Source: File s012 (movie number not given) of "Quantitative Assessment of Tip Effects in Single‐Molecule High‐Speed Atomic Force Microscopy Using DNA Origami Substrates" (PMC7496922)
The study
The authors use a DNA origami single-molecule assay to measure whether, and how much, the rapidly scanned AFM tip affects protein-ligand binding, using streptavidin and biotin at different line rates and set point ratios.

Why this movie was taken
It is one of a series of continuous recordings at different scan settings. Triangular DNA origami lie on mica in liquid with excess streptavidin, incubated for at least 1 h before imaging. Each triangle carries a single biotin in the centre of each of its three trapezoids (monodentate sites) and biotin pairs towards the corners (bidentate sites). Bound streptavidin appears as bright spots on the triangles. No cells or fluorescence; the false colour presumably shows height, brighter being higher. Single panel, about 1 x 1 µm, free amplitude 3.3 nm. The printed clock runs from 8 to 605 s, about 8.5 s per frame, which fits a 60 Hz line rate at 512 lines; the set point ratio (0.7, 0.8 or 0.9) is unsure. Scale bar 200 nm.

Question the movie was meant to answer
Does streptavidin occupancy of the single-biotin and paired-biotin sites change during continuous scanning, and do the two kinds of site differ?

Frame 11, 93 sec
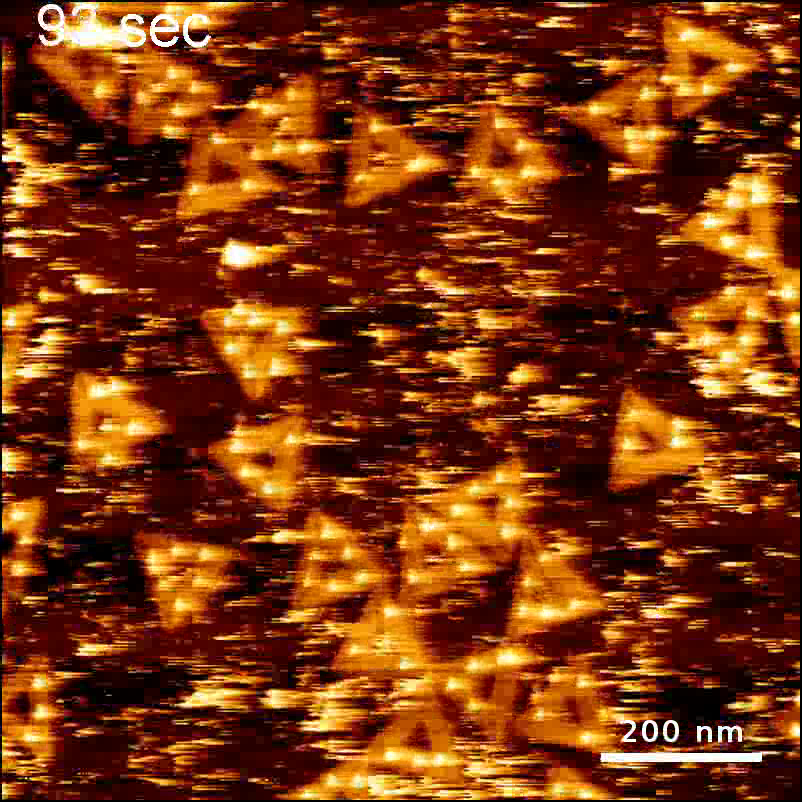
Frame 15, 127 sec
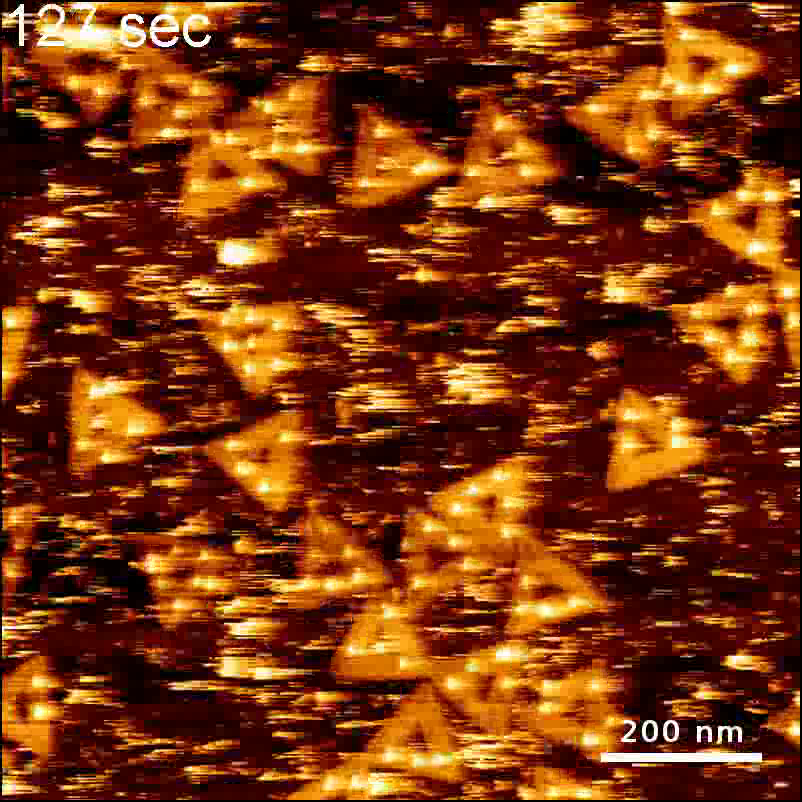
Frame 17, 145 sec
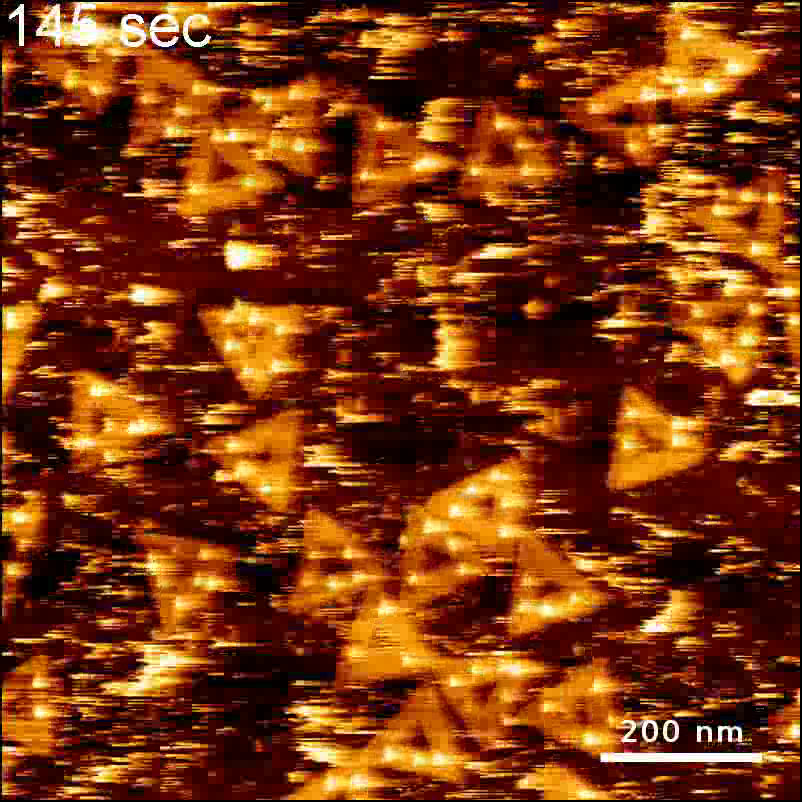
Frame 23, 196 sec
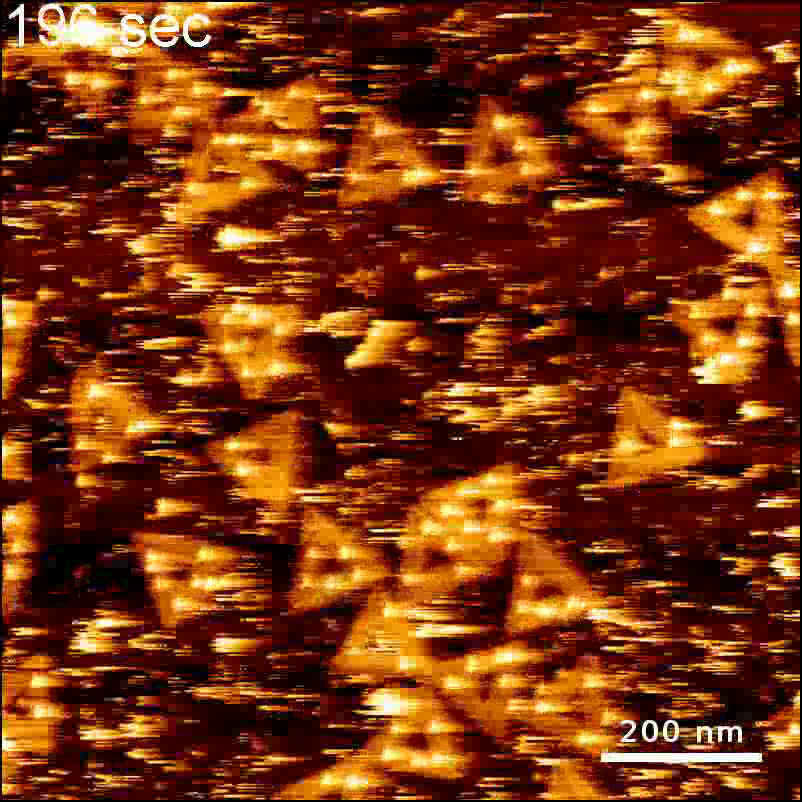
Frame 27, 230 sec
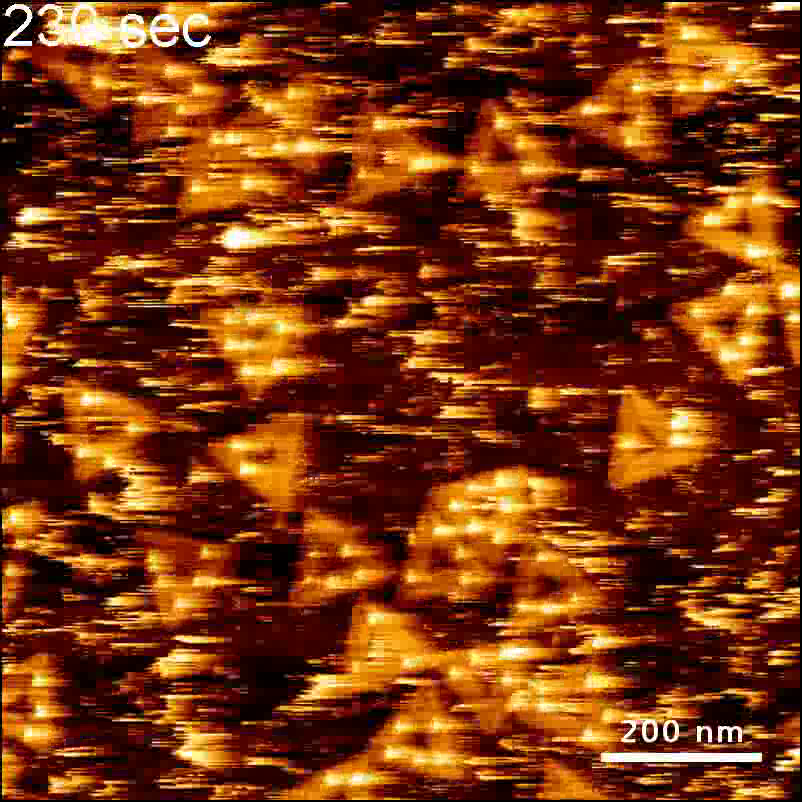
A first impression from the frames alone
Emptied paired sites refill but emptied single sites mostly do not, despite excess streptavidin. Four of five emptied paired sites regained a spot, but only one of nine emptied single sites did. With free protein present, both should be able to rebind. Continued tip impacts may remove one-pocket binders before the next scan sees them, a pair may capture protein more readily, or the single biotin strand may have been pulled out. In the last case the apparent loss would not be protein-ligand unbinding at all. Events are seen in the frames; valency is inferred from position and the mechanism is inference. Counts are small.

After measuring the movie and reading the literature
Single-biotin sites refill too in sister movies
In this recording 11 of 12 emptied paired-biotin sites but only 6 of 16 emptied single-biotin sites regained a protein, yet none of three sister recordings that could be scored showed the same contrast and one showed the reverse.

Streptavidin sits on DNA origami triangles at places offering one biotin or two. The first reader saw that when the protein is knocked off, paired places fill again but single ones mostly do not, and asked whether the tip keeps clearing them or had pulled out the biotin strand. The tests that would settle the mechanism, a pause in scanning or a labelled strand, cannot be made on these files.

I followed 16 triangles and measured spot height at six sites each. The contrast is present in this movie: 11 of 12 emptied pairs refilled against 6 of 16 singles. It shrinks with stricter dwell rules, 6 of 8 against 5 of 15, and five of the pair gaps are only three frames long. Single sites on triangles R, E and O plainly refill.

It does not repeat. In s014 it is reversed, 3 of 7 pairs and 20 of 22 singles; s011 gives 2 of 4 and 10 of 13, s006 6 of 11 and 10 of 17 (s014 seen by eye). Pooled, 22 of 34 pairs and 46 of 68 singles refill. The movies disagree with each other beyond chance at the first dwell rule (p 0.005) but not at stricter ones, so I claim no general equality, only that the asymmetry is not general. In all four movies pairs are lost less often than singles, as the paper reports.

On mechanism the evidence is mixed. Strand loss cannot explain the emptied singles that refill, and sites empty from the start fill much less often (19 of 71 sites), but it remains open for the ten unrefilled singles here. Repeated removal by the tip is neither shown nor excluded. Refilled singles are lost in only 2.5-4% of scans and brief spots show no excess in this movie, yet re-loss is somewhat above first loss in all four movies, and brief spots do exceed bare origami in s014 and s011. A hidden biotin or local depletion is untested.

The paper plots this contrast in Fig. 1b,c and reads it as the tip preventing rebinding. Its averaged single-site yields partly recover in some movies (Figs 3, S8). The nearest other paper I opened, PMC11475364, already analysed rebinding at single and paired linkers with far faster imaging.

The finding is therefore real but modest in this movie, already in the source as an example, and not repeated in 3 of 3 sisters. What is left is a caution about generalising from one trace.

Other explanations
1. Biotin strand pulled out. Not the general cause: 46 of 68 emptied singles refilled over four movies (35 of 65 at dwell 5, 27 of 59 at dwell 8). Initially empty singles filled in 19 of 71 cases over 3735 frames, against 66 refill events in 2007 frames at emptied ones, so many emptied sites still hold a ligand. Not excluded for the sites that never refill, including 10 of 16 here. About 10% as general cause; possible for a minority.
2. Tip removes new single binders before they are seen. Cannot be excluded (about 25%). Against: refilled singles are re-lost in 6/160, 16/536, 6/239 and 6/221 frames, 2.5-4% per scan; in the main movie brief spots at emptied singles (1/768) are no commoner than at ligand-free places (8/3246). For: re-loss exceeds first loss in all four movies (in s006 only slightly, 0.027 against 0.026), and brief spots do exceed ligand-free places in s014 (3/925 against 2/3792) and s011 (5/362 against 2/2466).
3. Pairs capture better because of two ligands. Supported in 1 of 4 movies only; a twofold advantage here is not excluded.
4. Missed detections at pairs. Contributes: 3-frame gaps, weaker effect at longer dwell.
5. Biotin transiently hidden by an altered spacer (the paper's idea) or protein depleted near the surface. Untested. Refill is slower than 20 nM protein and published association rates of 2e6-1e7 per M per s or more would predict, if that concentration held at the surface.

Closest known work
PMC7496922 (source, opened): same contrast in Fig. 1b,c with the tip-prevents-rebinding reading; no refill counts by site.
PMC11475364 (opened, keyword passages): streptavidin on origami with single and paired biotin linkers by HS-AFM at 50 ms per frame with excess protein; constant-on, constant-off and fluctuating sites, on and off dwell times, rebinding, about 40% net loss for single linkers and at most 10% for pairs. It differs in linkers, origami and speed. What is left beyond these is only the per-site refill count and its failure to repeat across sister movies.
PMC6394990 (opened, passages): association rates.
PMC12257290, PMC5716544: search results only.

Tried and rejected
Triangles C (moves about 100 px), Q, S, T (overlap, clock, scale bar) left out; site E1 misplaced and excluded. s005 rejected, unimodal histogram. Transient-spot test: no excess in the main movie, excess in s014 and s011; emptied pairs (4/175) show that it can find brief spots; its 'control mirror' column was never filled. One run stopped at threshold 140 on a formatting error; a check covers that threshold. Handedness of some sister triangles was chosen automatically; leaving the doubtful ones out keeps the direction in s014, but in s011 gives 2/2 and 8/11, the main movie's direction on 2 pairs. Literature search for staple pull-out by the tip found nothing direct.

